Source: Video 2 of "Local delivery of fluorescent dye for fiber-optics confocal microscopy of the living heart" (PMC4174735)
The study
The authors image isolated, arrested, Langendorff-perfused Sprague-Dawley rat hearts with a fiber-optics confocal microprobe, and compare two ways of delivering fluorescent dye: through the perfusate (a model of systemic delivery) or locally from a foam-agarose carrier on the probe tip.

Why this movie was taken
It is one of the perfusion examples. The file has no descriptive caption; from the order of videos and figure panels it should be right atrial subepicardial working myocardium (perfusion is clear from the text, the region is inferred). The perfusate is high-K/low-Ca Tyrode's solution with fluorescein sodium (1:50000). Single greyscale panel: bright means fluorescein, taken to mark extracellular space; dark means little dye, taken as cell interiors. Images are single optical planes about 26 µm deep, acquired at 12 Hz; full field 186 by 130 µm. Brightness and contrast may have been auto-adjusted. The blue bar is a scale bar, length not stated for the movie. No clock is printed; playback speed relative to acquisition is not stated.

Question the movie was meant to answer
What tissue structures can be seen, and how are they arranged, when the dye arrives by perfusion?

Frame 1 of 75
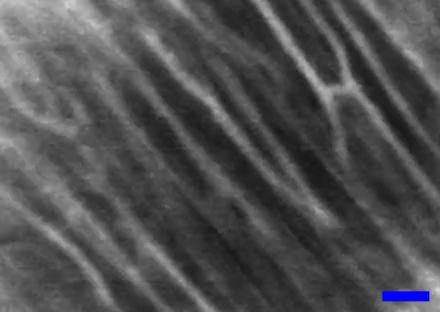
This is the outer wall of an arrested rat heart, probably right atrial working myocardium, where elongated myocytes lie side by side, joined end to end by intercalated discs that carry current and force along the fibre. Capillaries normally run between them, supplying oxygen over a diffusion distance of only a few micrometres. Here the high-potassium, low-calcium perfusate should hold the myocytes depolarised, with sodium channels inactivated and little calcium to drive contraction, so the tissue can be imaged almost still. Fluorescein arrives through the coronary vessels; as a small molecule it readily crosses capillary walls into the interstitium, and the experiment asks what architecture this reveals.

The dye has already filled the extracellular compartment. Myocytes exclude it and appear as dark, roughly parallel strips about 10 µm wide, a plausible atrial cell width, separated by bright channels. Two of these channels are joined by a short crossbridge, forming an H typical of a capillary anastomosis, though fluorescein alone cannot separate vessel lumen from interstitial cleft. Elsewhere a curved, hazier meshwork interrupts the alignment, probably connective tissue or myocytes crossing the optical plane obliquely. Individual cell ends are not clear, and one frame cannot show flow or confirm arrest.

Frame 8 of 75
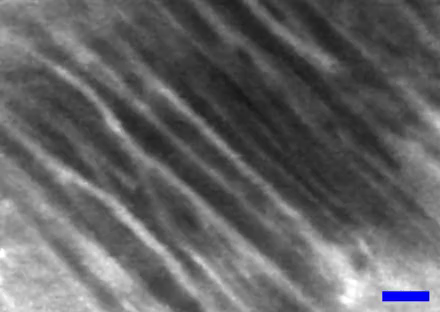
The myocytes stay quiescent, as expected of depolarised, calcium-poor muscle. The tissue barely moves until frame 6, then slides about 65 µm over the next two frames, obliquely to the fibre axis. Cells and channels travel together. Landmarks draw closer along the fibres by about 8% in the last frame, but they close just as much across the fibres, because the change runs only in the slide's direction. A twitch would shorten the fibres and thicken them, so line-by-line scanning of fast-moving tissue explains this better, and the probe is probably moving over the epicardium. The bright lower flank is therefore newly viewed tissue, not fresh dye arrival.

The H-shaped junction has left view, and the same plan continues beyond it: myocytes in register, with dye-filled channels running alongside them for over 100 µm. The sharpest channels are about 5–6 µm across, which fits capillaries, while the fainter, finer lines in the dark band are probably narrow clefts between tightly packed cells. Broad bright patches at the margins may be wider interstitium or connective tissue, where more extracellular volume holds more fluorescein.

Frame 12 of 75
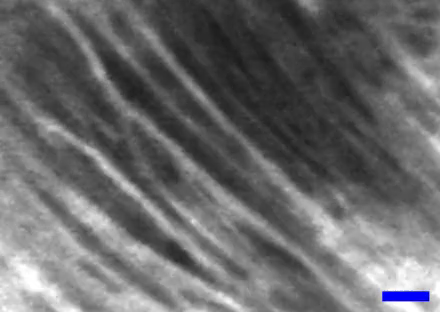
The myocardium is still quiescent, and this small slide carries more of the same sheet into view. Myocytes and channels move together by roughly 20–25 µm, mainly along the fibres. The slide stalls at frame 10, drifting about 3 µm across the fibres, then resumes. Spacing between landmarks opens and closes by up to about 6% along the fibres from one frame to the next, with similar changes across them, but ends only about 2% shorter than it began. Line-by-line scanning of unevenly moving tissue would do this, so probe or heart movement still explains it better than a twitch.

The new tissue shows how the cells are packed. Two dye channels converge around a dark myocyte profile that narrows to a point, and farther along the fibres another dark profile begins beside a neighbouring channel. Staggered, tapering profiles suggest that myocytes overlap rather than end in register, although a fibre tilting out of the optical plane would look the same, and no intercalated disc is resolved. The convergence itself could be a capillary branch or two clefts merging. The channels show no advancing dye front, so the fluorescein appears close to steady state over these frames.

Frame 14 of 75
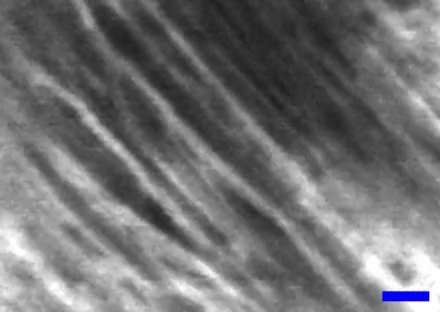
The myocardium stays arrested and is again carried passively under the probe. The same myocytes and dye channels slide together by roughly 20–23 µm, continuing obliquely along the fibres. Landmarks along the fibres spread by about 5% in the first frame and close by about 4% in the next, leaving almost no net change. That order is the reverse of a contraction followed by relaxation, and it fits uneven motion during line scanning.

The tapered myocyte profile keeps its shape and its flanking channels as it travels, so it is a stable feature of the tissue, though it could still be a tilted fibre. At the end of the dark, tightly packed bundle, the slide brings in a dye-rich region holding a rounded dark profile about 10 µm across. It excludes fluorescein, so it is not a dye-filled vessel; it may be a myocyte cut across its axis or a non-muscle cell in loose connective tissue. Channel brightness shows no consistent rise, so the dye still looks near steady state.

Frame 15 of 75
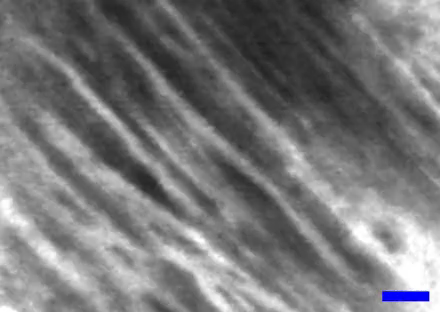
The arrested myocardium is still being carried passively beneath the probe, with no sign that the myocytes are contracting. The tapered myocyte profile, the flanking channels and the rounded profile all move together by about 14–16 µm, oblique to the fibre axis. The slide is now steady, and landmark spacing along the fibres changes by less than 1%. Spacing that settles when the motion settles points to scan distortion rather than stretch of the muscle.

The rounded profile keeps its size and its dark centre as more of the dye-rich region around it enters view. Fluorescein encircles it, so in this plane it is isolated from the packed myocyte bundle. That fits a cell in loose connective tissue, but a myocyte running through the plane remains possible. Beyond the tapered profile, a dark, blunt-ended profile enters with a bright channel curving along its flank, probably interstitium or a capillary bending around a neighbouring myocyte.

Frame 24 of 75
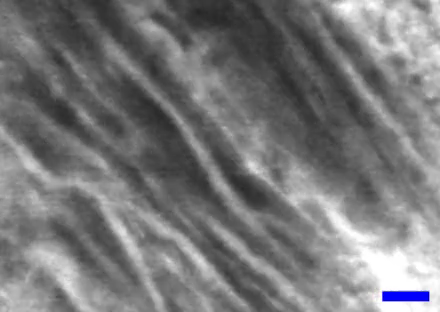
The arrested myocardium keeps sliding passively, but the imaging plane now probably shifts in depth too. Cells and channels travel about 25 µm along the fibres by frame 17, nearly stall by frames 19–21, then drift more across the fibres, with no shortening and recoil that would mark a twitch. Channels look slightly steeper at the end, as sideways motion during scanning could produce.

The rounded profile shrinks to a faint, narrow streak, so its encircled shape in the earlier notes was specific to that plane. This fits a small cell or a tapering cell end better than a long myocyte crossing the plane.

At the blunt-ended profile, once-hazy dye resolves into a bent channel that forks around the myocyte. Its branches are about 5–6 µm wide, consistent with a capillary branching between staggered cells, though interstitium remains possible. Beyond the packed bundle, a dye-rich zone speckled with dark profiles of a few micrometres is probably loose connective tissue.

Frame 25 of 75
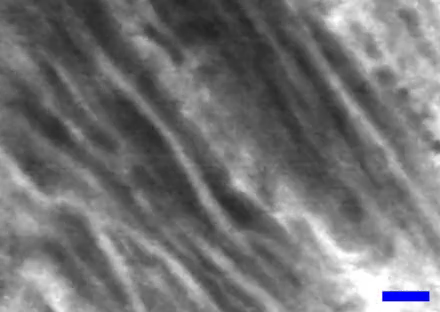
The arrested myocardium is still being carried passively under the probe, now mostly across the fibres. Myocytes, the forked channel and the channels in the packed bundle all shift together by about 8–11 µm. The small mismatch fits line scanning of moving tissue, and landmarks do not draw together along the fibres as they would in a twitch.

The shift shows more of the bundle's border with the dye-rich zone. A straight channel about 5 µm wide can be followed for over 100 µm, consistent with a capillary running parallel to the myocytes. Outside it lies a thin dark strip, probably the outermost myocyte layer, then the loose zone. There, dark profiles are now more distinct, several about 6–9 µm across, larger than I described earlier. They could be stromal cells or myocytes cut across; fluorescein cannot identify them. The fork stays intact, so the branching is a stable arrangement.

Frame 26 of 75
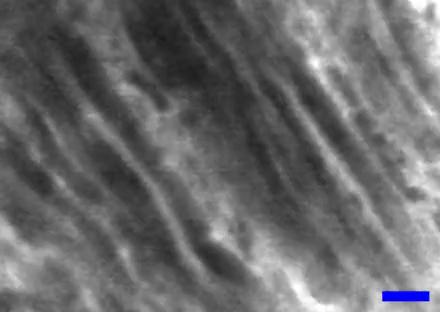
The arrested myocardium is carried across the probe about two and a half times as fast as in the last interval, and this reveals muscle beyond the loose zone. Myocytes, channels and the small dark profiles shift together by about 22 µm, more across the fibres than along them. The smaller, along-fibre part of the motion now runs back the way the tissue came in frames 6–20. Landmark spacing along the fibres changes by less than 1%, which again argues against a twitch.

On the far side of the dye-rich zone, more dark strips and a narrow channel run nearly parallel to the first bundle. The thin dark strip I called the outermost myocyte layer is therefore better read as the edge of one bundle, and the loose zone as a gap, roughly 20–25 µm wide here, between two bundles. It is probably a connective-tissue septum, whose larger extracellular volume holds more fluorescein; in other myocardium such layers let bundles slide past each other. The long channel keeps its course beside the first bundle, while the fork has largely left view.

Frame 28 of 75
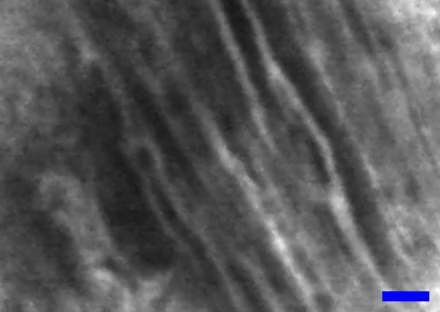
The arrested myocardium slides again, about 45 µm in the first frame and 34 µm in the second, oblique to the fibres. Along the fibres, the tissue is now clearly travelling back, opposite to its slide in frames 6–20. Myocytes and channels travel together. Landmarks along the fibres draw closer by only about 3–4% as the slide slows, which line scanning of decelerating tissue would produce; a twitch is less likely, though this spacing alone cannot exclude one.

The tissue brought in shows that the loose zone between bundles does not continue unchanged. Farther along the fibres, a dark strip about 8–10 µm wide, probably a myocyte, lies where the gap would extend, so my earlier septum may be a local cleft where bundles separate and rejoin. Channels flank this strip and spread apart around hazier tissue; the outer one winds for about 130 µm, consistent with a capillary following neighbouring cells. Inside the first bundle, two fine dye lines enclose a slender dark profile and meet at one end, suggesting a tapering cell between clefts.

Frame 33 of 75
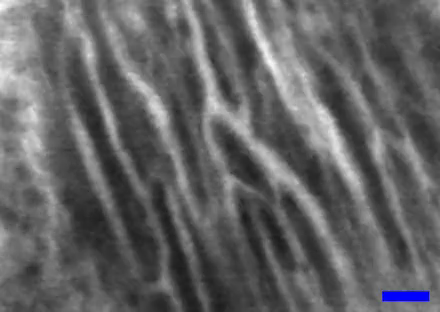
The arrested myocardium is still carried passively, mainly along its fibres, and the returning slide brings back tissue already seen. It moves about 14 and 11 µm, then 32 µm, a peak near 58 µm and 29 µm in the last frame. The H-shaped channel junction of frame 1 reappears in frames 31–32, turned by about 13–16° relative to the field. Its two channels, crossbridge and parallel neighbour are all recognisable, so this is a fixed piece of anatomy. One lower limb has dimmed, probably because the plane sits at a slightly different depth. The tissue around the junction is no brighter than before, so dye has not built up there. Landmarks spread by about 4% as the slide speeds up and close by about 3% in each of the next two frames, which fits line scanning better than a twitch.

Beyond the H, the tissue is new, and its parallel channels are cross-connected into a network. One channel, 5–6 µm wide, splits around a dark island about 35–40 µm long, and a thin crossbridge closes the loop. This fits capillary anastomoses passing between staggered myocytes, although merging clefts remain possible. The island is short for an atrial myocyte and is probably a cell end or oblique section. Nearby, a crossbridge closes one end of a longer dark strip, perhaps a blunt myocyte end. A band up to about 15 µm across is too wide for one capillary; it may be a small vessel, perhaps a venule, or adjoining channels with interstitium.

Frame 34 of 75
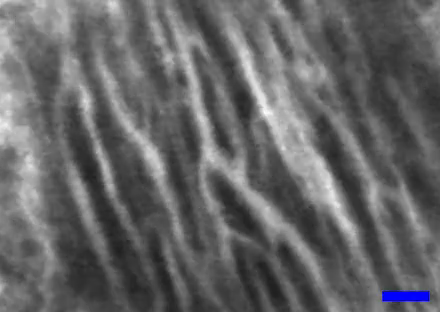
The arrested myocardium is carried about 21–23 µm farther, mainly along the fibres. Myocytes and channels move together, and spacing along the looped channel changes by only about 3%, so nothing suggests contraction.

The slide helps with two uncertain structures. The dark strip closed by a crossbridge now shows a probable second, tapered end, where a short side branch links its flanking channels. It is about 45–50 µm long and lies in series with the earlier island, giving two successive loops along one channel. Repeated cross-links fit a capillary mesh around staggered myocytes. Both islands are short for whole atrial myocytes, so they are probably partial sections of cells leaving the plane.

The wide band narrows at one end to a single channel and divides at the other into a sharp channel and a hazier one, with mottled dye between. This favours converging channels with interstitium over my suggested venule, although a vessel crossing the plane obliquely remains possible.

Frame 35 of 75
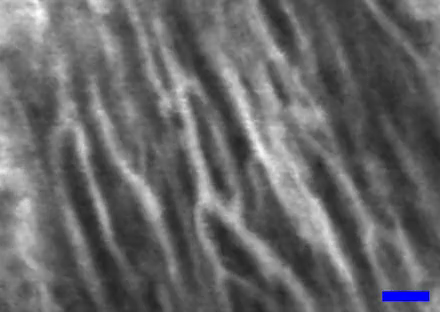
The arrested myocardium is still being carried passively along its fibres, about 18–19 µm this time, a little slower than before. The successive loops, the bent channel beside them and the wide band travel together, and spacing along the loops changes by only about 2%, so there is no sign of a twitch.

The slide shows a myocyte end more clearly. Between two long channels, a dark strip about 9 µm wide now closes in a rounded dye arch, and it continues for at least 70 µm to the field's edge. That is closer to a whole atrial myocyte than the short islands, though a cell dipping out of the plane would also look rounded.

At the tapered end of the second island, two fine channels approach from farther along the fibres, so the network probably continues between staggered cells. Inside the wide band, a small, darker gap about 6 µm across now separates two strands, which further favours converging channels over a single venule.

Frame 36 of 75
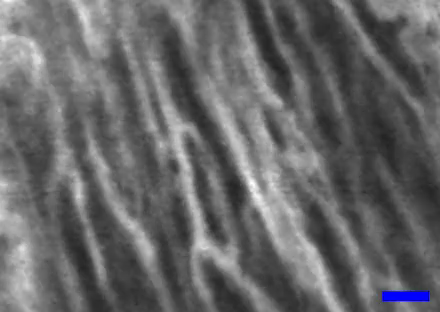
The arrested myocardium is still carried passively along its fibres, by about 18–20 µm. The island in the looped channel lengthens by only about 4%, within the range scan distortion has produced so far, so nothing suggests a twitch.

The imaging plane may have shifted slightly in depth. The dye arch around the end of the 9 µm strip is now hazy and one flank has faded, which weakens my reading of it as a clear myocyte end. The gap inside the wide band is also less dark. However, two strands still meet around a dim wedge as they enter the band, so converging channels remain likelier than a single venule.

The two fine channels approaching the island can now be followed for about 40 µm, running side by side along a slender, probably myocyte, strip. Nearby, another dark strip about 8 µm wide narrows to an end where its flanking channels converge, again consistent with staggered cells. A curved, dye-rich patch entering at the margin may be loose connective tissue.

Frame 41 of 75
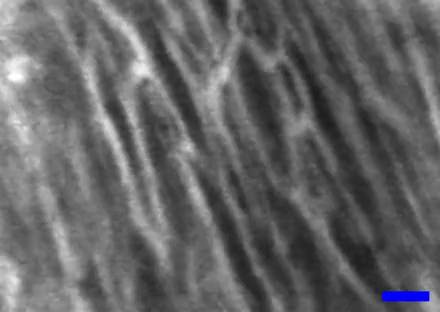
The arrested myocardium is carried passively about 90–95 µm farther, mainly along the fibres: roughly 21–24 µm in most frames, slower (about 15 and 11–15 µm) in the third and last. Landmarks move together, with spacing varying by only about 6%, so nothing suggests a twitch.

The new tissue holds the densest cross-linking so far. One channel about 6 µm wide cuts against the fibre direction for nearly 30 µm and joins longitudinal channels at a Y. From its far end, a zigzag link leads to a neighbouring channel, which forms another closed loop about 25 µm long. These links appear as this region enters view and persist as it moves. Intercalated-disc clefts are only tens of nanometres wide, so such broad crossings are more likely capillary anastomoses or wider interstitium around cell ends. Nearby, another channel splits at a bright node, and two channels meet around the tapered end of a dark strip at least 60 µm long, probably a myocyte.

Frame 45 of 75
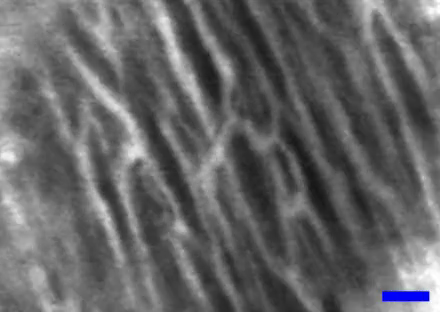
The arrested myocardium keeps sliding passively along its fibres, but the slide is dying away: about 13 µm, then 10, then roughly 6 in each of the last two frames. Spacing across the cross-linked region changes by only 1–2%, so no contraction shows.

The slowing reveals what the cross-links connect. The oblique channel continues past the zigzag, kinks and becomes another longitudinal channel. A myocyte-like dark strip about 9 µm wide tapers between that channel and its neighbour. The zigzag's low point also receives a faint channel, so dye cups a blunter, paler profile beside it. Staggered cell ends with connecting capillaries or wider clefts around them explain both crossings.

From frame 43, one margin brightens over myocytes already in view, and this patch stays nearly fixed while tissue slides beneath. Distant channels do not brighten similarly, so local tilt into a shallower, dye-rich layer, or dye pooled at the probe's edge, is likelier than new vascular delivery.

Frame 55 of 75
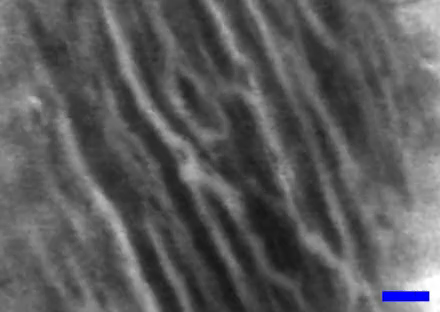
The arrested myocardium has not settled: the slowing in my last note was only a pause. Passive sliding along the fibres resumes at roughly 10 µm per frame, peaks near 22 µm by frame 48, then fades to about 7 µm. Landmark spacing changes by only about 5%, so nothing suggests a twitch.

The earlier cross-links leave view, and the new tissue shows cell ends facing each other. Dye encloses a dark profile about 8–10 µm wide with a rounded end; beside it, a second arch caps a dark strip running the opposite way. These are probably overlapping myocyte ends, though either cell could be dipping out of the plane. Nearby, a channel forks at a bright node around another dark strip, while a kinked channel meets its neighbour and divides again, both consistent with capillary branching.

A dye-rich patch at the margin now travels with the myocytes, so this one is probably loose connective tissue rather than dye pooled at the probe's edge.

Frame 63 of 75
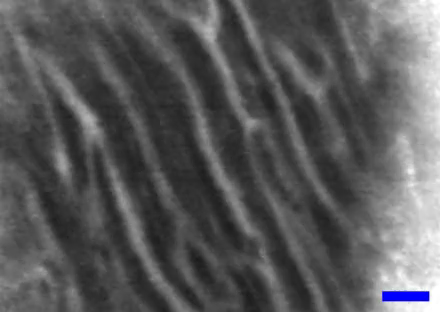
The arrested myocardium keeps sliding passively, mainly along the fibres, by about 70 µm in total. It moves about 8 µm at first, speeds to roughly 12 µm per frame by frame 58, then settles near 6–9 µm. Myocytes and channels move together, with no shortening and recoil to suggest a twitch.

The rounded profile stays outlined by dye, but it is only about 25–30 µm long. It is therefore probably a myocyte tip or partial section, as the earlier islands were. Beyond it, two long channels are separated by a dark strip about 20 µm wide, perhaps two myocytes packed so tightly that their cleft is unresolved.

New branch points keep appearing: a Y, a small side branch, and a channel dividing around a slender dark strip. One limb fades out after a bright swelling, as a vessel or cleft leaving the plane would. These fit a capillary mesh around staggered cells. Along the bundle's border, bright strands move with the muscle, suggesting dye-rich connective tissue, although plane tilt may add to the brightening.

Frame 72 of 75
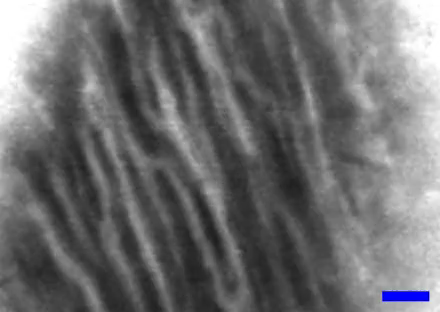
The arrested myocardium is still carried passively along its fibres, but the slide now accelerates: about 7–11 µm per frame until frame 69, then about 33, 47 and 44 µm, roughly 175 µm in total. Landmarks along the fibres spread by about 10–12% as the fast slide starts, close by about 6% in the next frame and change by only 2% in the last. Across the fibres they hardly change. Spreading first, without any thinning of the fibres, is the opposite of a twitch and fits line scanning of accelerating tissue.

In places the new muscle is finely divided, with dye channels roughly 8–12 µm apart, probably because slimmer myocytes or tapering ends overlap there. Typical spacing across the field, about 12 µm, is close to the 13 µm of frame 63, so this is local variation rather than a different kind of muscle. The Y seen last time leads to a second node, whose two limbs enclose a slender dark strip at least 45 µm long, probably a tapering myocyte. Nearby, an arched crossbridge joins neighbouring channels, consistent with capillary anastomosis. A broader channel fades out, as if leaving the plane.

Dye-rich tissue now borders the muscle on both sides and moves with it, favouring connective tissue around a narrowing bundle, although plane tilt may strengthen the brightness.

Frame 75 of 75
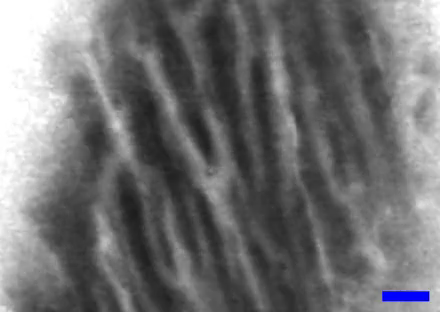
The arrested myocardium is still being carried passively as the movie ends. It moves about 65 µm, mostly along the fibres: nearly 30 µm in the first frame, about 15, then about 20. Spacing between landmarks changes by only about 2%, so nothing suggests a twitch.

The slide shows both ends of one muscle profile. A dark strip about 8–10 µm wide runs from a fork to the arched crossbridge, roughly 60 µm, so it could be most of an atrial myocyte, though its tips may only leave the plane. Nearby, two channels merge in the opposite sense, around another dark taper. Such opposed forks fit overlapping cell ends with a capillary mesh between them, but fluorescein still cannot separate capillary from cleft.

In the dye-rich border, an oval dark profile about 15 µm long travels with the muscle; it is probably a stromal cell, supporting connective tissue there. No dye front appears, so fluorescein remains near steady state.

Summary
Arrested heart muscle excludes fluorescein while its extracellular compartment fills, exposing the packing of elongated, probably atrial, myocytes. In other work, capillaries run between such cells and small dyes leak from them into the interstitium. The high-potassium, low-calcium perfusate should prevent contraction, and I saw no clear twitch in 75 frames (about 6 s if every acquired frame plays in sequence). Landmark spacing changed briefly when the slide sped up or slowed, as line scanning of moving tissue would produce, and did not shorten the fibres while thickening them.

Motion was passive sliding. The tissue moved one way along its fibres until about frame 20, drifted across them, then travelled back, so later frames mix revisited and new tissue rather than development. Frame 1 showed parallel myocytes and an H-shaped channel junction; the same H returned in frames 31–32 with its shape kept. By frame 24, staggered profiles, a fork and a dye-rich border appeared. Frames 26–28 suggested a local gap between bundles. Frames 33–45 held the densest loops and cross-links; frames 45–63 added opposed cell ends and more branch points. By frame 75, muscle lay between dye-rich borders. Dye entered before the movie began, no front advanced, and the tissue around the H was no brighter on its return, consistent with near steady state. Sliding and depth changes prevent firm uptake measurements.

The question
The movie answers this partly. Arrangement is clear: myocyte profiles, often about 8–10 µm wide, lie side by side, separated by longitudinal dye channels (frames 1, 33 and 45). Such a regular striated extracellular space is what other work reports for atrial working myocardium, against an irregular mesh in nodal tissue [PMC4725960], which supports the inferred region. Channels branch and cross-link (frames 1, 33, 41–45), while tapered or rounded profiles suggest staggered, overlapping cells (frames 45, 55 and 75). Dye-rich zones, probably connective tissue, border bundles (frames 24 and 75).

Identity is less clear. Channels about 5–6 µm wide fit capillaries, but fluorescein cannot separate lumen from interstitium, and blur may widen narrow clefts. A probe with the same field size in related work had optical sections about 7 µm thick [PMC4725960], so a cell leaving the plane can look like a cell end. I resolved no intercalated discs. Without local-delivery images, this movie cannot compare the two routes.

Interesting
First, cross-links often sit beside tapered or blunt myocyte profiles (frames 33, 45 and 75). Capillaries may cross where staggered cells leave space, providing alternative flow paths. The returning H shows that at least one cross-link is fixed anatomy. Confidence is moderate for the association, low for its cause. Perfuse a large, vessel-retained dextran with fluorescein, take depth stacks, and label cell ends with connexin 43 or N-cadherin.

Second, channel spacing varies within single fields, mostly about 10–17 µm, with gaps near 8 µm and others of 20 µm or more (frames 63–75). Some myocytes may be tightly paired with no capillary between them, lengthening oxygen diffusion paths; thinner cells or unresolved clefts could also explain it. Confidence is low. Reconstruct membranes and endothelium with wheat germ agglutinin and isolectin.

Third, dye-rich borders contain rounded or oval dark profiles (frames 24–25 and 75). These may be stromal cells in connective tissue that allows bundles to slide and could separate them electrically. Confidence is moderate for connective tissue, low for cell identity and function. Combine vimentin and collagen labelling with optical mapping across these borders.

